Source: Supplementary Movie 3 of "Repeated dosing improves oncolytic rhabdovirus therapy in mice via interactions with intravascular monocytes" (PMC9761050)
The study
The authors inject an attenuated vesicular stomatitis virus (VSV∆M51) intravenously into mice bearing tumours under the skin, as one dose or two doses 48 h apart, and use intravital microscopy to follow virus, infection and immune cells in the living animal.

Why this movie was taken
It is part of the study of neutrophil behaviour in infected tumours. The tumour is exposed on a skin flap in an anaesthetised mouse; the matching figure uses CT-26 LacZ colon carcinoma, grown in BALB/c mice. Green is GFP made from the viral reporter gene, marking infected areas; magenta is Ly6G antibody, marking neutrophils; gray is vessels (the movie legend says FITC-BSA, the matching figure Qtracker 655). Single panel. A white arrow is drawn on the first frame; the paper does not say what it marks. The printed clock runs from 0 to about 20 min 51 s; scale bar 50 µm. The dose number and the time since virus injection are not stated for this movie.

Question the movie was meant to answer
How do neutrophils behave in the tumour in relation to the areas of viral infection?

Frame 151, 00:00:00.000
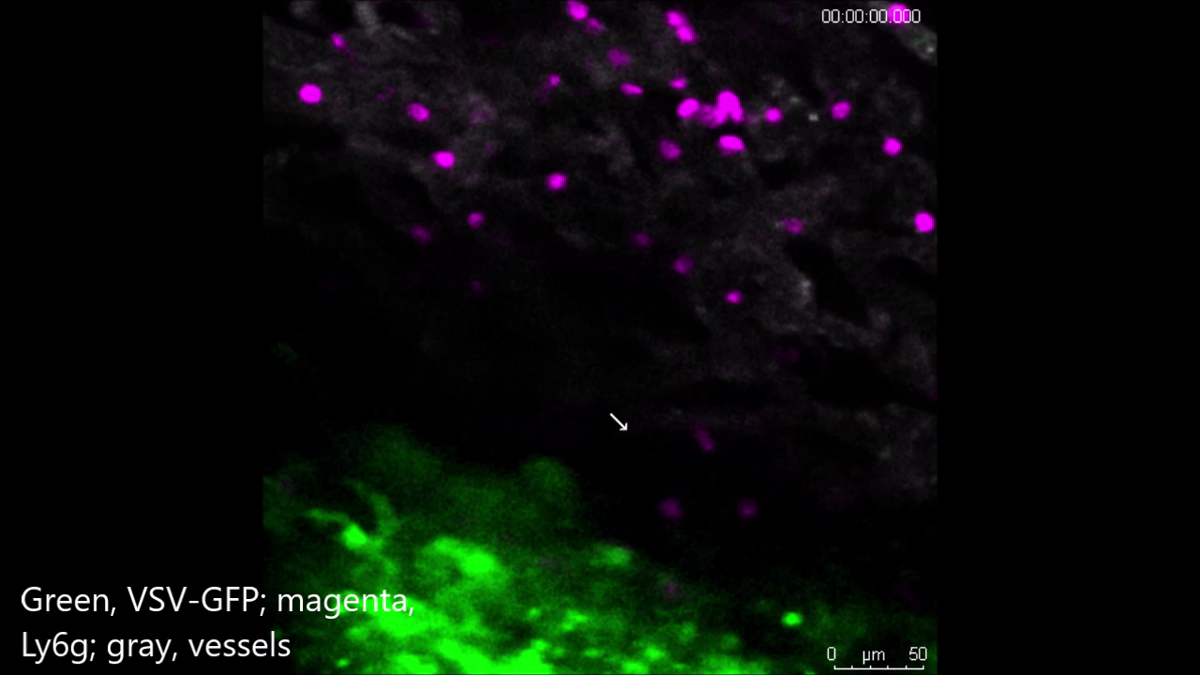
An infected tumour is meeting the innate immune system at the edge of an infection focus. VSV∆M51 carries a matrix protein that cannot properly block the host's antiviral response, so healthy cells usually shut it down with interferon, while many tumour cells respond poorly and let it replicate. GFP is made only where viral genes are expressed, so it reports productive infection rather than virus particles. Infected tissue typically releases cytokines and chemokines that make vessel walls adhesive and draw neutrophils out to crawl through the tissue. The movie asks whether Ly6G-labelled neutrophils head for the infected cells, patrol elsewhere or stay put.

At the start, infection is dense and confluent in one zone, with a diffuse margin and a few isolated GFP-positive cells beyond it. Most neutrophils, including a small cluster, lie some distance away in tissue carrying the vessel signal; whether each is inside a vessel or already outside cannot be told. Between the two lies a sparsely populated strip tens of micrometres wide, where a few dimmer neutrophils sit near the infected border, perhaps deeper or less well reached by antibody. At least two fainter Ly6G-positive bodies already overlap the GFP margin, so some neutrophils may be among infected cells from the outset. Most neutrophils are rounded and a few elongated, but one frame cannot show whether any are migrating.

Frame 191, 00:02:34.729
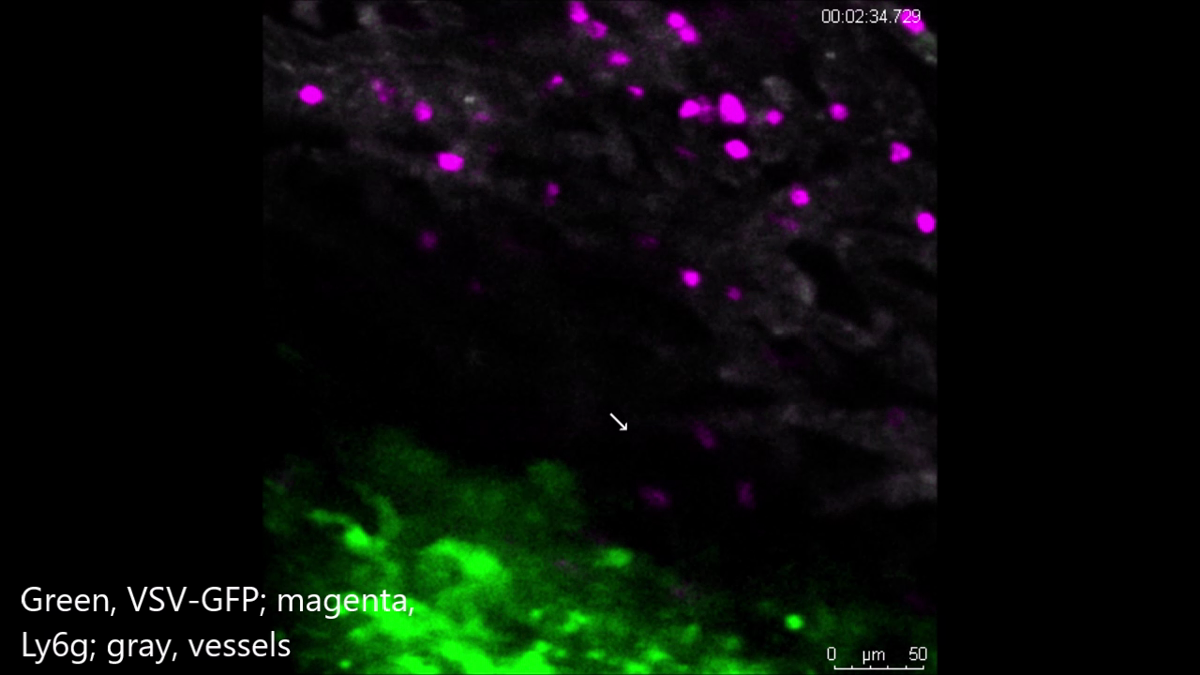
Neutrophils are mostly holding position, with a minority crawling slowly, and there is no common movement toward the infected cells. Most of the cluster and the rounded cells in the vascularised zone shift only a few micrometres, little more than tissue drift, which suggests cells arrested on vessel walls or lodged in tissue. One neutrophil far from the infection seems to crawl a few tens of micrometres.

Beside the dense GFP zone, two dim neutrophils stretch out late in the interval; one slides about 10 µm, roughly parallel to the border, and the other moves slightly away from it. Their elongation fits actin-driven crawling. Closer in, two fainter Ly6G-positive bodies also move, one about 14 µm along the infected edge and one about 9 µm within the GFP margin. They are probably neutrophils already patrolling infected tissue, although in a single plane they could lie above or below it.

In the vascularised tissue, a bright neutrophil appears between about 1:11 and 1:47 and then nearly stops. It was probably caught from flowing blood, though it could have risen from another depth. GFP stays unchanged, as expected, since viral gene expression and spread take hours.

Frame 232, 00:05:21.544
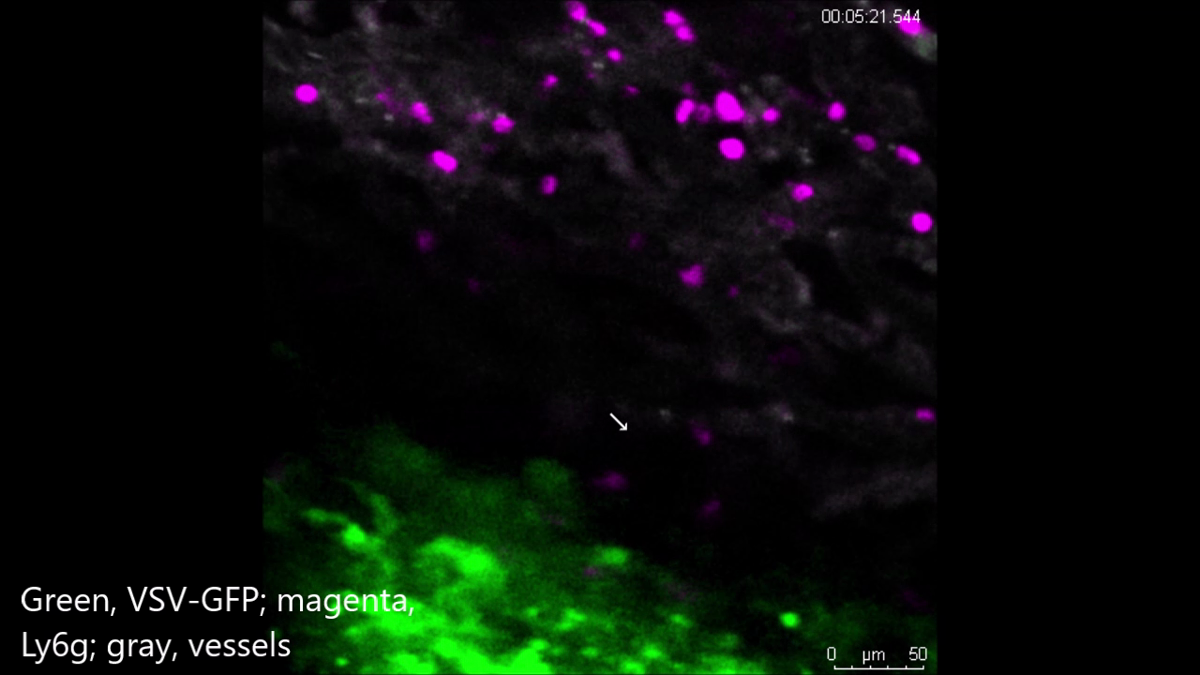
A faint neutrophil is probably entering the infected margin, while two brighter ones patrol just outside it. The faint Ly6G-positive body that had been creeping along the edge crawls about 27 µm, roughly 10 µm/min, and ends some 12 µm inside the diffuse GFP. Another faint body moves about 17 µm within the margin. Overlap in depth is not excluded, but steady motion along the edge fits crawling cells better than debris.

Outside, the nearer border cell also crawls about 25 µm, roughly 9 µm/min, close to the 8 µm/min median reported for neutrophils in bacterially infected mouse tissue (PMC2645696). It travels along the infected edge and stops short of a GFP-positive bulge. The second, which had edged away, turns back and covers about 20 µm. A third beside them rounds up in place, so the paths could reflect a local chemokine gradient or simply tissue structure.

In the vascularised zone most neutrophils stay put. Between about 3:58 and 4:45, three appear abruptly; two hold their positions and one is gone by 5:21. This supports arrest from flow, with one attachment probably too weak to last, though movement in depth remains possible. GFP is unchanged.

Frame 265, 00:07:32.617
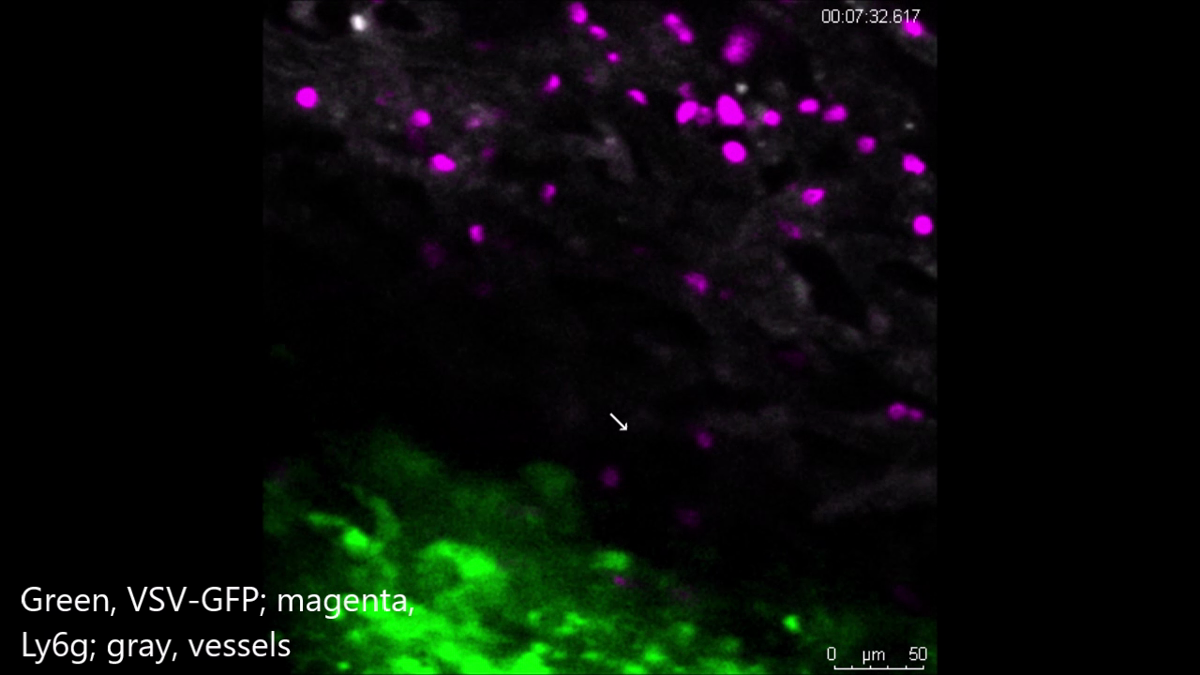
The brighter border neutrophils have switched from crawling to mostly pausing, while fainter ones keep moving inside the infected margin. The nearer border cell rounds up and barely moves, suggesting its leading edge has withdrawn. Its partner crawls about 12 µm toward the infected side, mostly in the first minute and a half, then slows short of the dense GFP. The third stays put. Within the margin, a small Ly6G-positive body shifts about 15 µm along the edge, and the faint one that crossed the border earlier goes about 15 µm further, to nearly 20 µm inside. If these are neutrophils at the same depth as the infected cells, infected tissue is open at least to a few.

In the vascularised zone, neutrophil turnover continues. One vanishes within about 12 s, while another appears by 5:57 at the edge of the sparse strip and holds position, as expected of detachment and capture from flow. Another near the cluster brightens over more than a minute, which better fits movement in depth. GFP is unchanged and no wave of neutrophils crosses the strip.

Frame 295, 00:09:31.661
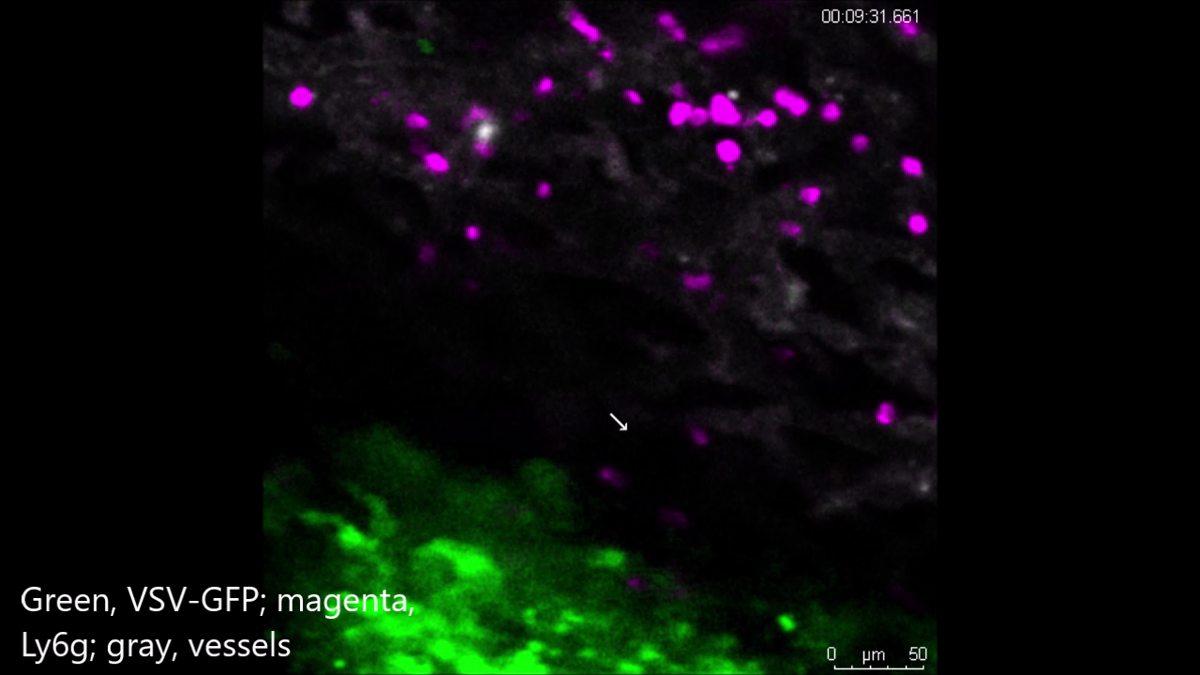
Neutrophils at the infection border remain mostly paused, but the small Ly6G-positive body within the GFP margin keeps moving, about 10 µm further along it. That persistence favours a slowly crawling neutrophil over debris, though overlap in depth is not excluded. The fainter one deeper in the diffuse GFP slows to about 7 µm. Of the border cells, the nearer one stretches without advancing, and its partner creeps several micrometres.

Arrivals in the vascularised zone now outnumber losses: about 30 Ly6G-positive bodies can be resolved there, against about 23 at the start, unless a small depth change is exposing more cells. One neutrophil appears by 8:08, holds for about a minute and largely fades by 9:31, and another near the cluster is seen only around 9:07, which fits short-lived attachment or passage in blood. One cell beside the cluster enlarges by 8:08 and later looks two-lobed, perhaps because a second neutrophil settled against it.

Vessel tracer brightens briefly along a branching path around 8:20, suggesting uneven perfusion or a small depth change. Compact tracer-bright bodies, at 7:44–8:08 and again at 9:31, look more like material carried in blood. A faint GFP-positive body also appears at 9:31, too suddenly for new expression, so it was probably carried in too. The infected zone keeps its outline.

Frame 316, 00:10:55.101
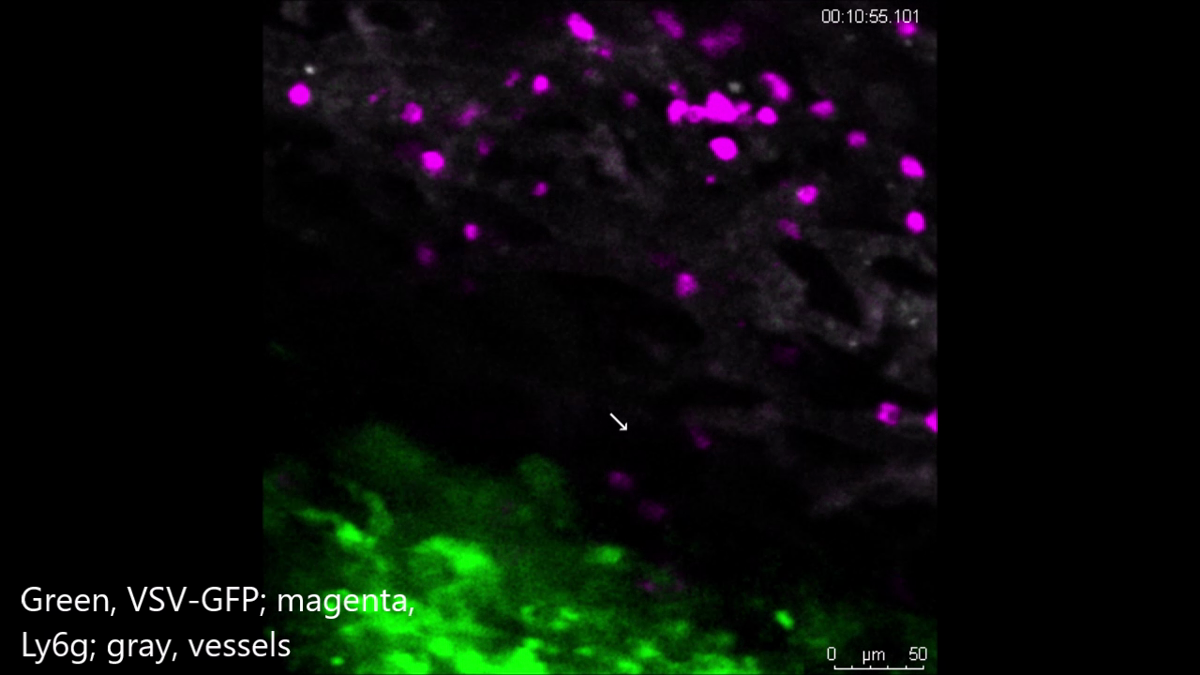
Border neutrophils have resumed slow crawling, but they move closer to each other rather than into the infection. The nearer one backs off about 7 µm from the GFP-positive bulge, while its partner creeps about 13 µm along the edge towards it, roughly halving their gap. A shared guidance track, or attraction between neutrophils, is possible, but two cells cannot establish either. The third stays put. Within the GFP margin, the small body shifts another 7 µm or so, while the fainter one deeper in nearly stops.

In the vascularised zone, an elongated neutrophil rounds up by 10:07 after moving only a few micrometres, and a small Ly6G-positive body beside it disappears by 10:19. The main cluster holds together.

The bright tracer-positive body apparently travels about 35 µm by 9:43 and is gone by 9:55, as expected of material carried in blood. The GFP-positive body also vanishes, which again fits transport rather than infection. The infected zone keeps its outline.

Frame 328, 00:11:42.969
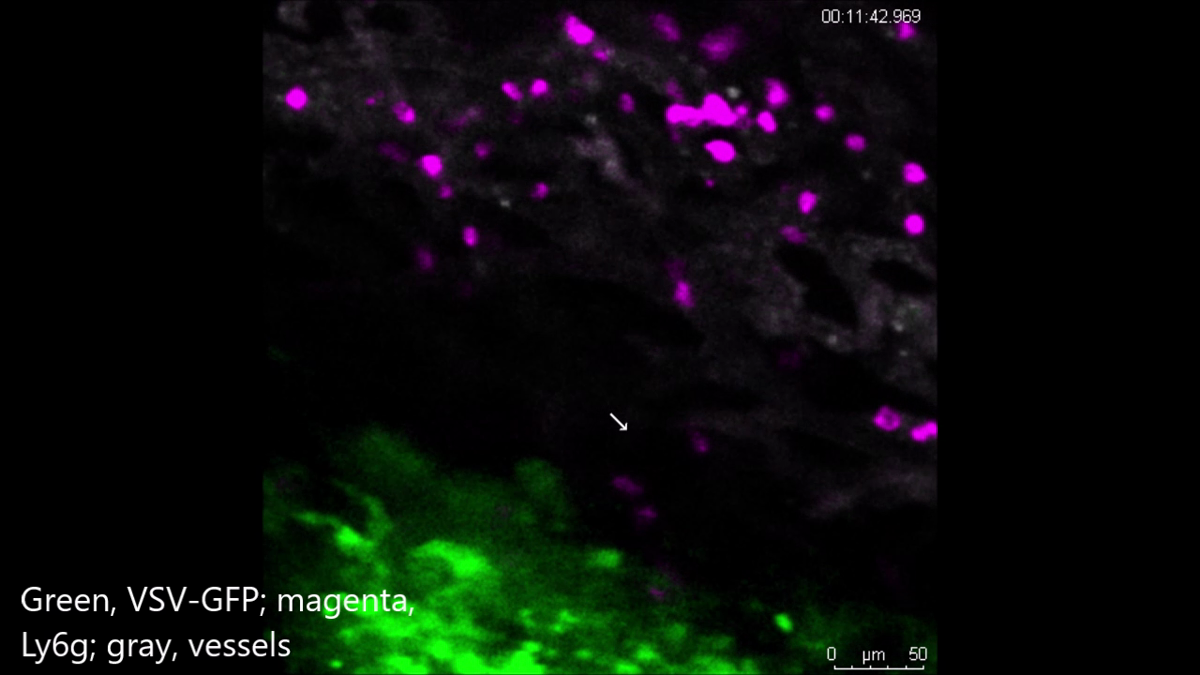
The two border neutrophils keep closing on each other instead of entering the infection. The nearer one stretches and crawls about 5 µm towards its partner, which creeps only 2–3 µm, so their gap narrows from roughly 25 to 20 µm. This continues the earlier approach and favours a shared track or mutual attraction, although two cells still cannot separate those. The third holds position, and the small body within the GFP margin moves about another 6 µm.

At the edge of the sparse strip, a neutrophil narrows and elongates with little net travel, while a dim Ly6G-positive body slides about 8 µm towards its rear. This fits local probing, not yet a crossing. In the vascularised zone, one dim neutrophil rounds up and brightens by 11:18, probably by moving in depth, and a small Ly6G-positive body appears only at 11:42. Most others, including the cluster, stay put. The infected zone is unchanged.

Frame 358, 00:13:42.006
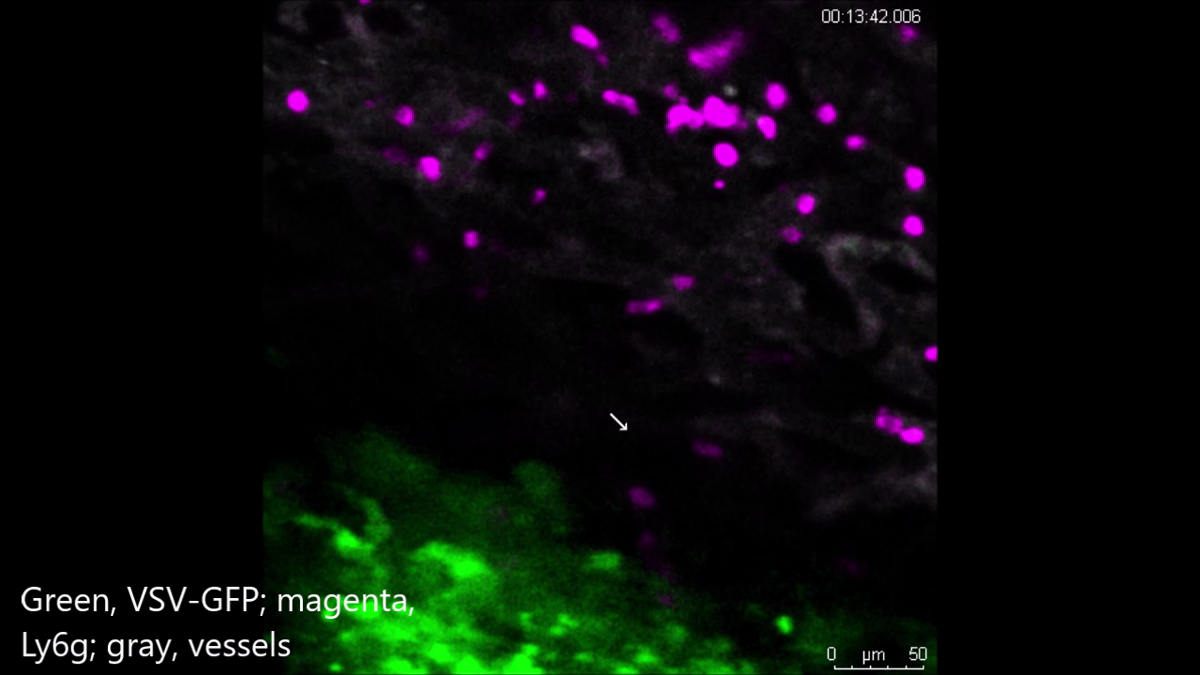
Neutrophils at the edge of the sparse strip have gone from probing to crawling, but they run along the strip more than across it. The elongated cell noted earlier turns through a bent shape by 12:18, then crawls about 19 µm (roughly 13 µm/min), gaining under 10 µm toward the infection. The dim body behind it, apparently a second neutrophil, moves about 10 µm and separates from it by 13:18. The turn and sideways course suggest guidance by matrix or a vessel wall, or a chemokine gradient too weak to steer them straight inward.

At the infection border, the partner slips about 15 µm toward the infected side and dims, perhaps moving deeper. The nearer cell follows about 10 µm, leaving their gap near 25 µm, which weakens mutual attraction and fits a shared track better. The third, long stationary, stretches and advances several micrometres. Farther along the margin, a dim outlying neutrophil that had been still starts to crawl, covering about 22 µm roughly parallel to the infection.

In the vascularised zone, a bright elongated signal appears after 13:18 where a dim neutrophil lay, probably from flow or depth. The cluster holds. GFP keeps its outline but has dimmed by about a fifth since the start, which bleaching or a small depth change could explain without any loss of infected cells.

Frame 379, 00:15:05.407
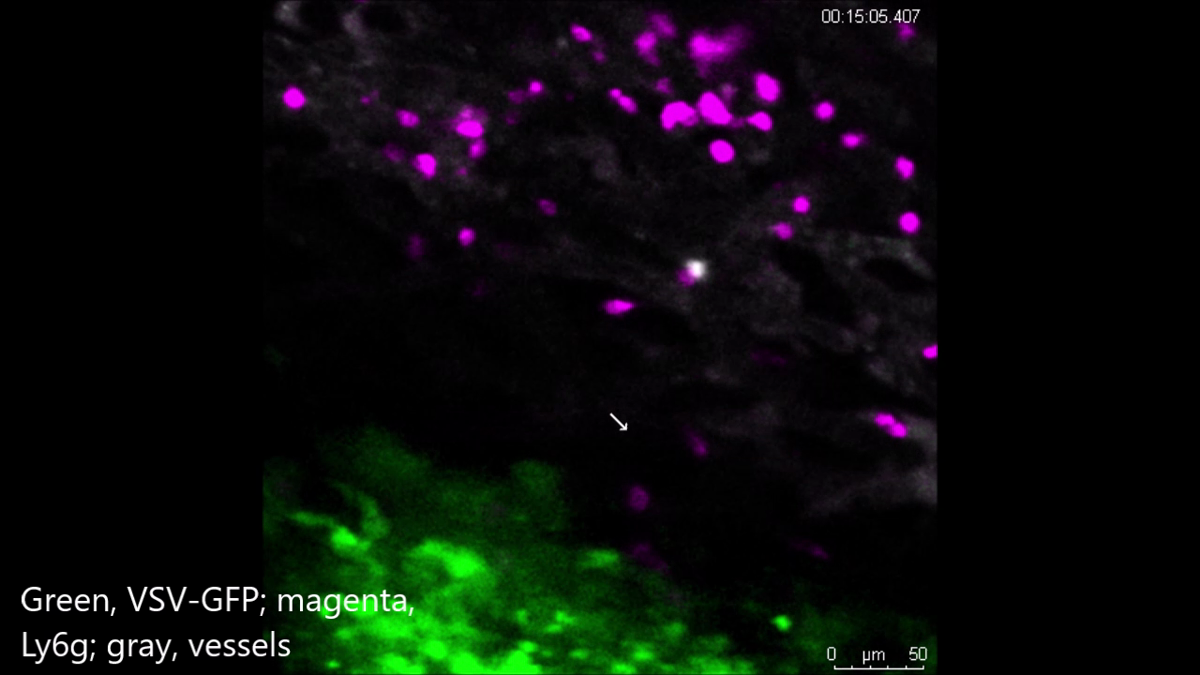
One border neutrophil reaches the infected edge, while others keep patrolling the tissue between vessels and infection. The partner creeps roughly 8 µm farther as a dim, blurred shape and ends within about 4 µm of the GFP, beside another faint Ly6G-positive body already there. The nearer cell barely moves, so their approach has ended. The outlying neutrophil crawls another 20 µm or so, parallel to the margin.

The crawling cell at the edge of the sparse strip covers about another 12 µm by 15:05, mostly before 14:17, then nearly stops. It stays on its sideways course, shortening and brightening with almost no gain toward the GFP, which again favours a physical track over a strong inward gradient. Its former neighbour stays behind, and by 15:05 a bright tracer-positive body lies against it, suggesting a perfused vessel nearby, so this neutrophil may itself be on a vessel wall.

In the vascularised zone, a bright neutrophil appears at 14:05. By 14:17 its signal lies nearly 30 µm away, too fast for crawling, and then stays; rolling followed by arrest is likely, though two different cells are possible. A GFP-positive speck beside the cluster is seen only at 14:05, as expected of carried material. The infected zone keeps its outline.

